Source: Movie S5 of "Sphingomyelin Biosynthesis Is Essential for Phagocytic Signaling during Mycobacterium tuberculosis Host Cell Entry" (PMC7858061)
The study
The authors block sphingolipid production in cultured phagocytic cells, with drugs or by gene knockout, and test what this does to the uptake of mycobacteria and of zymosan A, yeast-derived particles used to mimic a pathogen.

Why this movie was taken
It follows Rho GTPase activity in living RAW264.7 mouse macrophages given zymosan particles (red; about 10 per cell). The cells carry a fluorescent reporter (green), the p21-binding domain of PAK, which binds the active, GTP-bound form of Rac1 and Cdc42; local enrichment of green reports where they are active. The caption calls the tag GFP, the methods YFP. Left panel, labelled WT: wild-type cell. Right panel, labelled Sptlc2: knockout cell lacking Sptlc2, a subunit of the enzyme that starts sphingolipid synthesis. The caption names only the knockout, but the labels show both. Confocal time-lapse, one frame every 15 s; printed clock 0 to 750 s. Scale bar 5 µm.

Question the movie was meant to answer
Where and when does the reporter signal change in cells exposed to particles, and does it behave the same in the two genotypes?

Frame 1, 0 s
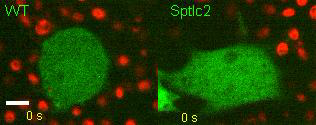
Macrophages engulf yeast-like particles by wrapping them in a cup of plasma membrane driven by actin. From other work, zymosan's β-glucans engage receptors such as Dectin-1, whose signalling recruits exchange factors that load Rac1 and Cdc42 with GTP at the contact site. These GTPases then drive actin branching through WAVE and WASP-family proteins and Arp2/3, and are normally switched off as the cup closes. The PAK domain reporter is soluble, so local GTPase activation should draw it from the cytosol to the membrane under a particle. Losing Sptlc2 blocks the first step of sphingolipid synthesis; the test is whether a membrane short of these lipids can still start and organise this response.

At 0 s both cells look unengaged. The reporter is spread through each cell body with no cup or clear rim around any particle; a slightly brighter patch at the wild-type cell's lower tip is too faint to interpret. Several particles lie close to the wild-type edge, and one sits just off the knockout's upper shoulder, but proximity does not prove receptor binding. The knockout is more spread and has a round reporter-poor area, perhaps a vacuole. Its brighter overall signal may reflect higher reporter expression, so only local enrichment within each cell is informative.

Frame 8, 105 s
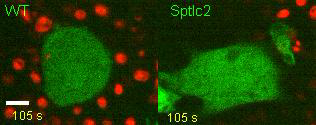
A reporter-filled, motile structure now meets the particles off the knockout cell's shoulder, but there is no clear sign of localised Rac1/Cdc42 activation. It appears among them at 15 s, swells into a smooth round body about 6 µm wide by 60 to 75 s, then by 105 s is elongated and ragged, with thin extensions. Swelling and reshaping this fast suggests a bleb or a dorsal protrusion moving through the confocal plane; with no visible link to the main body, it could also be another cell. Its reporter mostly fills the interior, as cytosol would. At 60 s its edge is notched around a small particle without a distinct bright rim, and the brighter edges at 105 s may be thin membrane folds. Nearby larger particles fade from view, which could be displacement or loss of focus and does not show uptake.

The wild-type cell retracts its lower tip, and the faint patch there is gone. Its reporter stays diffuse despite adjacent particles, so neither genotype shows a convincing cup yet.

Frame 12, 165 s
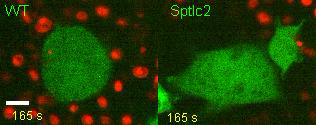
The small reporter-filled structure beside the knockout cell remodels its surface quickly, but not in the pattern of a cup closing on a particle. By 120 s its lower end forms a thin, reporter-bright loop around a reporter-poor space about 3 µm across. The loop persists at 135 s and is filled in by 150 s. It holds no clear zymosan, so it is probably a membrane fold, ruffle or macropinocytic cup. Active Rac1 could brighten such a rim, but so could cytosol in a folded sheet. By 165 s the structure is broad and angular with thin spikes, which makes a simple bleb less likely than a neighbouring cell or spreading lobe. Small particles stay at its outer edge without a distinct rim, and a blurred particle signal overlapping it fades by 165 s, which does not establish uptake.

The main knockout cell draws in its tapered end. A particle now touches the wild-type cell's side, yet both main cells keep diffuse reporter.

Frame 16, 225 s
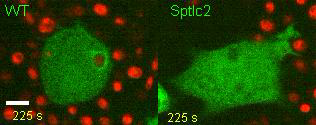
The wild-type cell now mounts the first convincing local Rac1/Cdc42 response. At 180 s the reporter brightens slightly just inside the side facing a particle that stays outside. By 195 s this is a distinct patch around a faint zymosan signal, and by 225 s it is a rim around a particle nearly 3 µm across, within the cell outline. The reporter brightens before the particle comes into focus, which fits a cup base entering the plane ahead of a particle taken in from above. GTP-loaded Rac1/Cdc42 on that membrane probably drives actin assembly there, but one plane cannot show whether the cup has sealed.

The knockout's small structure becomes continuous with the main cell by 210 s, so it is more likely this cell's protrusion than a neighbour, although overlap remains possible. It narrows into a fork with thin arms beside a particle. This could be partial wrapping or retraction; the contact shows no comparable reporter rim.

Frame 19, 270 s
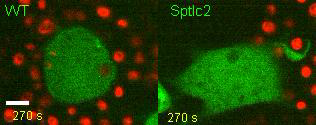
The wild-type cell appears to end its Rac1/Cdc42 response at the particle it was enclosing, while the knockout shapes a cup. In the wild type, the reporter rim persists at 240 s and is lost by 255 s. The particle stays equally visible across that step, so a focus shift is an unlikely cause; the local signal lasted about a minute, which fits GTP hydrolysis as a cup closes. As the rim goes, the particle slides about 2.5 µm along the cell edge, probably carried by the cortex. Sealing remains unproven.

The knockout's fork now looks like an early cup, so my retraction alternative is less likely. Its lower arm becomes a crescent beneath the nearly stationary particle by 240 s, and by 270 s has a thick base and a thin arm up the far side. The crescent is only about 1.1 to 1.2 times as bright as the main body, little more than this protrusion was before it met the particle, so any local Rac1/Cdc42 activity is weak, though a thin sheet may understate it. A dark gap separates it from the particle, the top is open, and its link to the main body is lost in this plane, so a neighbour's cup remains possible.

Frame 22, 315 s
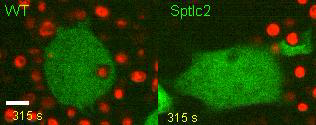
The wild-type cell now holds its particle with local Rac1/Cdc42 activity off. The zymosan sharpens within a reporter-poor space by 315 s, yet no bright rim returns, which fits a response switched off at or after cup closure, although one plane still cannot prove sealing. Fine protrusions appear at the cell's lower edge by 300 s and its top by 315 s, so its surface stays motile.

The knockout's cup persists without closing. Its arm bows away from the particle through 300 s, then broadens by 315 s into a dim sheet, while the base flattens. The particle shifts about 1.5 µm and the base follows, suggesting tethering or shared movement. Reporter at the base rises only slightly, to about 1.2 to 1.3 times the main body. Rac1/Cdc42 may be becoming active there, but this is far from a bright membrane rim and thickening also adds cytosolic reporter. Poorly directed protrusion could explain the spreading, as could the sheet tilting through the plane; neither shows that sphingolipid loss blocks closure.

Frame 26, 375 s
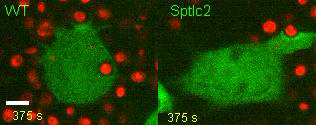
The knockout's cup stays open while a Rac1/Cdc42 signal at its particle becomes convincing. The far-side sheet fades by 345 s without wrapping over the top, while a short lip rises on the near side. The cup then broadens and the gap beneath the particle narrows, so by 375 s the particle sits in a shallow pocket with its upper half exposed. Reporter lining this pocket reaches about 1.4 times the main body at 330 s and again at 375 s, while the rest of the protrusion stays near cytosolic level, so the enrichment follows the contact. The cup has now lasted over two minutes. The particle moves nearly 2 µm outward with it rather than into the cell. The cup rejoins the main body in this plane, favouring a protrusion, yet it runs past the panel edge, so an overlapping neighbour is still possible.

The wild-type cell's particle sharpens inside it without regaining a rim, strengthening the switch-off reading. Reporter brightens at two spots along the ruffling top from 330 to 360 s; one persists at 375 s, at about 1.6 times the cell body, beneath a particle coming into focus, possibly a new response.

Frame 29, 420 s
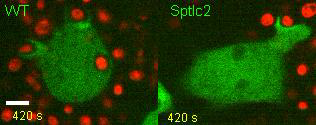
The wild-type cell now starts a second local Rac1/Cdc42 response at one contact and intensifies another at its top. Its side is only faintly ragged at 390 s, sends out a protrusion by 405 s, and by 420 s forms a two-armed fork around a particle. Reporter is strongest at the base of the fork, about 1.3 times the cell body, while the thin arms are dimmer, so GTPase activation probably begins at the contact base before the arms extend. The patch at the cell's top grows to nearly twice the body level directly beneath another particle, supporting a real response there, though a ruffle remains possible. The earlier particle stays inside without a rim, and a small zymosan signal flashes into view inside the upper side at 405 s, also without one.

The knockout's cup is still open about three minutes after it formed, and its lining is at its brightest, about 1.5 times the main body. Its near-side lip lengthens by roughly 1.5 µm in the last 15 s, probably by actin growth, unless it tilted into the plane. The far side rounds into a blunt lobe, leaving the cup lopsided, and the particle rides a further 2 µm outward. The lobe joins the main body, making a neighbour less likely.

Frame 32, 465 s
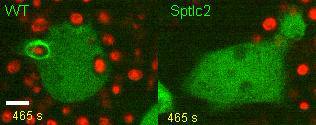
The wild-type cell turns its fork into a full enclosure in this plane, with the clearest Rac1/Cdc42 activation so far. By 435 s the reporter lines a deep cup, brightest at the base, with arms along both sides of the particle; by 450 s the arms meet in a continuous ring, up to about 2.5 times the cell body and still bright at 465 s. The particle moves about 2.5 µm toward the cell, probably pulled in by actomyosin or by cup retraction. The thin ring far outshines the cytosol, so reporter is concentrated at the membrane; closure above and below is unproven. The patch at the cell's top has largely faded by 450 s while its particle stays outside, so it was a ruffle or an abortive response.

The knockout's cup loses its shape without visible enclosure. Its lip broadens at 435 s, the lining is gone by 450 s apart from a small patch at the outer edge, and the lobe rounds up with diffuse reporter. The clear contact signal therefore lasted roughly two minutes, from about 330 to 435 s, at much lower strength than the wild-type ring, unless the cup left the plane. The particle moves a further 2.5 µm outward and blurs at the lobe's upper edge, the opposite direction from the wild-type particle.

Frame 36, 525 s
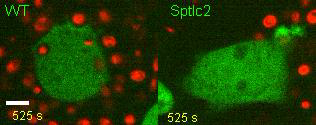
The wild-type cell switches off Rac1/Cdc42 around its second particle and draws it inside. The reporter ring weakens at 480 s, most on the side facing the medium, leaves only a partial arc by 495 s and is gone by 510 s, while the particle stays sharp in a reporter-poor space. Defocus therefore cannot easily explain the loss. The response lasted about 75 to 90 s, close to the first, supporting GTPase inactivation around cup closure. Beneath the particle at the cell's top, reporter brightens again at 480 to 510 s, up to 1.8 times the cell body, then falls with the particle still outside: a second attempt there without uptake, or another ruffle. A small particle returns to focus inside the upper side, with a faint, brief bright patch nearby at 495 s; its entry was not seen. The first particle fades, probably leaving the plane.

The knockout's lobe shrinks sharply by 495 s, through retraction or drift out of focus. A particle, probably the one its cup held, sharpens again just outside the lobe at 480 to 495 s, so that cup apparently failed. The shoulder then rises over a blurred particle, and by 525 s two compact, reporter-rich patches nearly join. The brighter reaches about 1.9 times the main body, well above the earlier cup, suggesting renewed Rac1/Cdc42 activity without Sptlc2. Neither patch encloses a particle, and ruffles remain possible.

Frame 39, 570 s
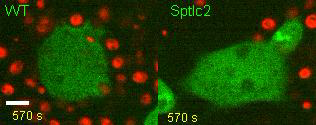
The knockout cell sustains one compact zone of reporter enrichment while a lobe grows out around it, so Rac1/Cdc42 can evidently be activated strongly without Sptlc2, but no cup is organised in this plane. The two patches of my last note now look like parts of one protrusion: they merge by 540 to 555 s, and the farther one broadens into a lobe about 7 µm long filled with diffuse reporter. The nearer patch holds at about twice the main body through 570 s, close to the strength of the wild-type rings. That makes local activation much more likely than cytosol filling, though a folded ruffle could also concentrate reporter. The patch lies within about 2 µm of the blurred particle, so a cup mostly above or below the plane is possible, but the large outside particle is also near. The blurred particle fades under the lobe without a rim; uptake is not shown.

The wild-type cell is nearly quiet, with only a faint arc beneath the particle at its top. Its sharp side particle, probably the second one taken up, fades by 540 to 555 s, likely leaving the plane. The upper-side particle remains visible without a rim, and a blurred particle overlaps the lower flank, also without clear enrichment.

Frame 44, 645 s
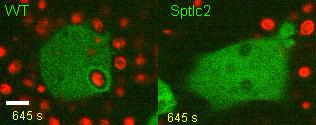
The wild-type cell mounts another strong Rac1/Cdc42 response, around the blurred particle at its lower flank. As the particle sharpens at 585 s, a faint reporter crescent lies on its cell-facing side. It brightens there at 600 s while the outer side is still weak, then forms a continuous ring at twice the cell-body level or more at 615 to 630 s, before dimming on all sides by 645 s. The base is thus activated before the outer margin. The particle stays sharp in a reporter-poor space, so defocus alone is an unlikely cause; inactivation around closure fits, though sealing above and below is unseen. It also moves about 2.5 µm inward, probably drawn in by the cup. The signal has lasted about 45 to 60 s and is repeating the rise and fall of the earlier ones. A short bright protrusion also rises beside the top particle at 585 to 600 s and subsides.

The knockout's bright patch narrows at 585 s into a streak about 4 µm long, with no particle in focus, and is gone by 600 s. It lasted about 60 to 75 s, like a wild-type response, but without a visible ring; this favours a folded ruffle, with or without local GTPase activity. The lobe then blends into the body and shrinks to two small remnants, probably retracting or leaving the plane, while the large nearby particles stay outside.

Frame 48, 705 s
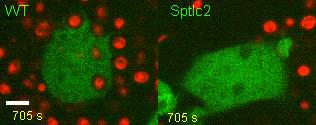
The wild-type cell shuts off its third clear Rac1/Cdc42 response. By 660 s the ring has fallen to about cytosol level except for a modest arc on its lower flank. The outer strip that still shows is probably mostly the thin layer of cytoplasm between the particle's compartment and the medium; only a trace remains at 675 s, and it is gone by 690 s. The enrichment lasted about 60 to 75 s, like the earlier two, and was lost from inner and outer sides together, so the frames do not show which end of the cup is inactivated first. The particle stays inside as the reporter-poor space around it tightens, perhaps as membrane fits to it, although the particle's smaller profile suggests some shift through the plane. A brief bright patch over a faint central particle at 690 s could be a new cup from above. By 705 s the cell's top rises beside the particle there, without a distinct bright rim.

The knockout's outer remnant disappears by 690 s, but the inner one grows into a wedge only slightly brighter than the main body. A blurred zymosan signal lies between the two. A partial cup is possible, but so weak a signal is better explained by a folded, retracting ruffle, and no enclosure is visible.

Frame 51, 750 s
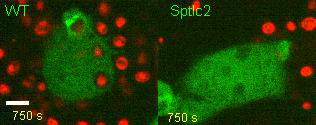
The wild-type cell launches a fourth clear Rac1/Cdc42 response, around the particle at its top. This is the same particle beneath which reporter rose at about 375 to 420 s and 480 to 510 s without uptake, so the cell appears to need several attempts before a cup advances. The raised edge of my last note was this cup starting: a thin reporter-lined arm climbs one side by 720 s, and a bright base with arms on both sides follows by 735 s. A ring surrounds the particle by 750 s, about twice the cell-body level on its outer side while the base has dimmed. Activity thus appears to pass from base to closing margin, where actin probably brings the arms together. The particle dims as the ring peaks, so it is partly leaving the plane; sealing is unproven and switch-off falls after the movie. Particles already inside regain no rim.

The knockout's wedge sinks into its shoulder by 735 s, leaving a barely brighter corner over blurred zymosan, which favours a retracting ruffle. Over the movie, this cell reaches strong local enrichment once but never completes a ring, whereas the wild type repeats brief, particle-shaped responses. That suggests impaired organisation rather than absent activation, but rests on one main cell per genotype.

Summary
Macrophages engulf zymosan by extending an actin-driven membrane cup. From other work, active Rac and Cdc42 accumulate at the cup and are lost as uptake completes; in macrophages with PI3K blocked, the same type of reporter persists at the base of cups that never close (PMC4634337). The PAK-domain reporter shows where this happens.

Both cells start with diffuse reporter (0 s). The wild-type cell then mounts four clear, particle-shaped responses: about 180–255 s, 405–510 s, 585–675 s, and from about 705–720 s to the end. The first is weaker; the later rings reach 2 to 2.5 times the cell body. In the first three, enrichment lasts about 60–90 s and disappears while the particle stays within the cell outline. The fourth forms on a particle beneath which reporter had risen twice before without uptake (375–420 and 480–510 s), and is still bright at 750 s.

The knockout cell makes a motile protrusion at one shoulder. It forms an open cup from about 240 to 435 s, whose lining is barely brighter than cytosol at first and reaches only about 1.5 times the main body. The cup loses shape, and its particle, carried outward, probably stays outside. A patch without a visible ring (525–585 s) reaches twice the body level; a later wedge (705–735 s) is hardly enriched. Sealing is unproven in one plane, and thick folds can mimic enrichment.

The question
Partly answered. In the wild-type cell, reporter changes at particle contacts, lining the cup, briefly ringing the particle, then fading. The 225, 420, 450–510, 585–660 and 750 s frames show this. Other nearby particles draw no response, so proximity alone is insufficient.

The knockout cell behaves differently: its cup signal is weaker and lingers (clearest 330–435 s), its one strong signal (525–585 s) matches the wild type in strength and duration but is not fitted to an in-focus particle, and no ring completes. Sptlc2 therefore seems not strictly needed for activation but may help organise productive cups. This agrees with other work in Sptlc2-null dendritic-like cells, which did not take up zymosan and showed less surface Dectin-1 (PMC4592247). One main cell per genotype, one confocal plane, differing brightness and no membrane-volume control prevent a firm conclusion; Rac1 and Cdc42 cannot be separated.

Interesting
First, the wild-type's second, third and fourth responses brighten at the cell-facing base before the outer margin (435–450, 585–615 and 720–750 s), so GTPase activation may travel up the cup. The order of loss is not consistent: the second ring dims first on its outer side, the third on both sides together. Confidence is moderate for the rise, because particles shift through the plane. Fast 3D imaging with separate Rac1 and Cdc42 FRET sensors and a membrane marker would test it.

Second, particles move about 2.5 to 3.5 µm inward during the second and third wild-type responses, whereas the knockout's particle rides its cup outward. Actomyosin pulling or cup retraction could draw particles in and may fail without sphingolipids. The movement is clear but the mechanism is a guess; tracking particles and F-actin under myosin II inhibition would help.

Third, the knockout's lingering open cup may lack the PI3K signal that helps end Rac/Cdc42 activity at large particles. In this study's companion Akt-PH movie, which reports PI3K lipid products, a knockout arm beside a particle rises to only about 1.1 times the cell body, against two to three times at the wild-type cup. Confidence is low: these are single cells, and the shown PI3K requirement applies to particles larger than these. Imaging both reporters together in many cells, before and after restoring Sptlc2 or sphingolipids, would test it.

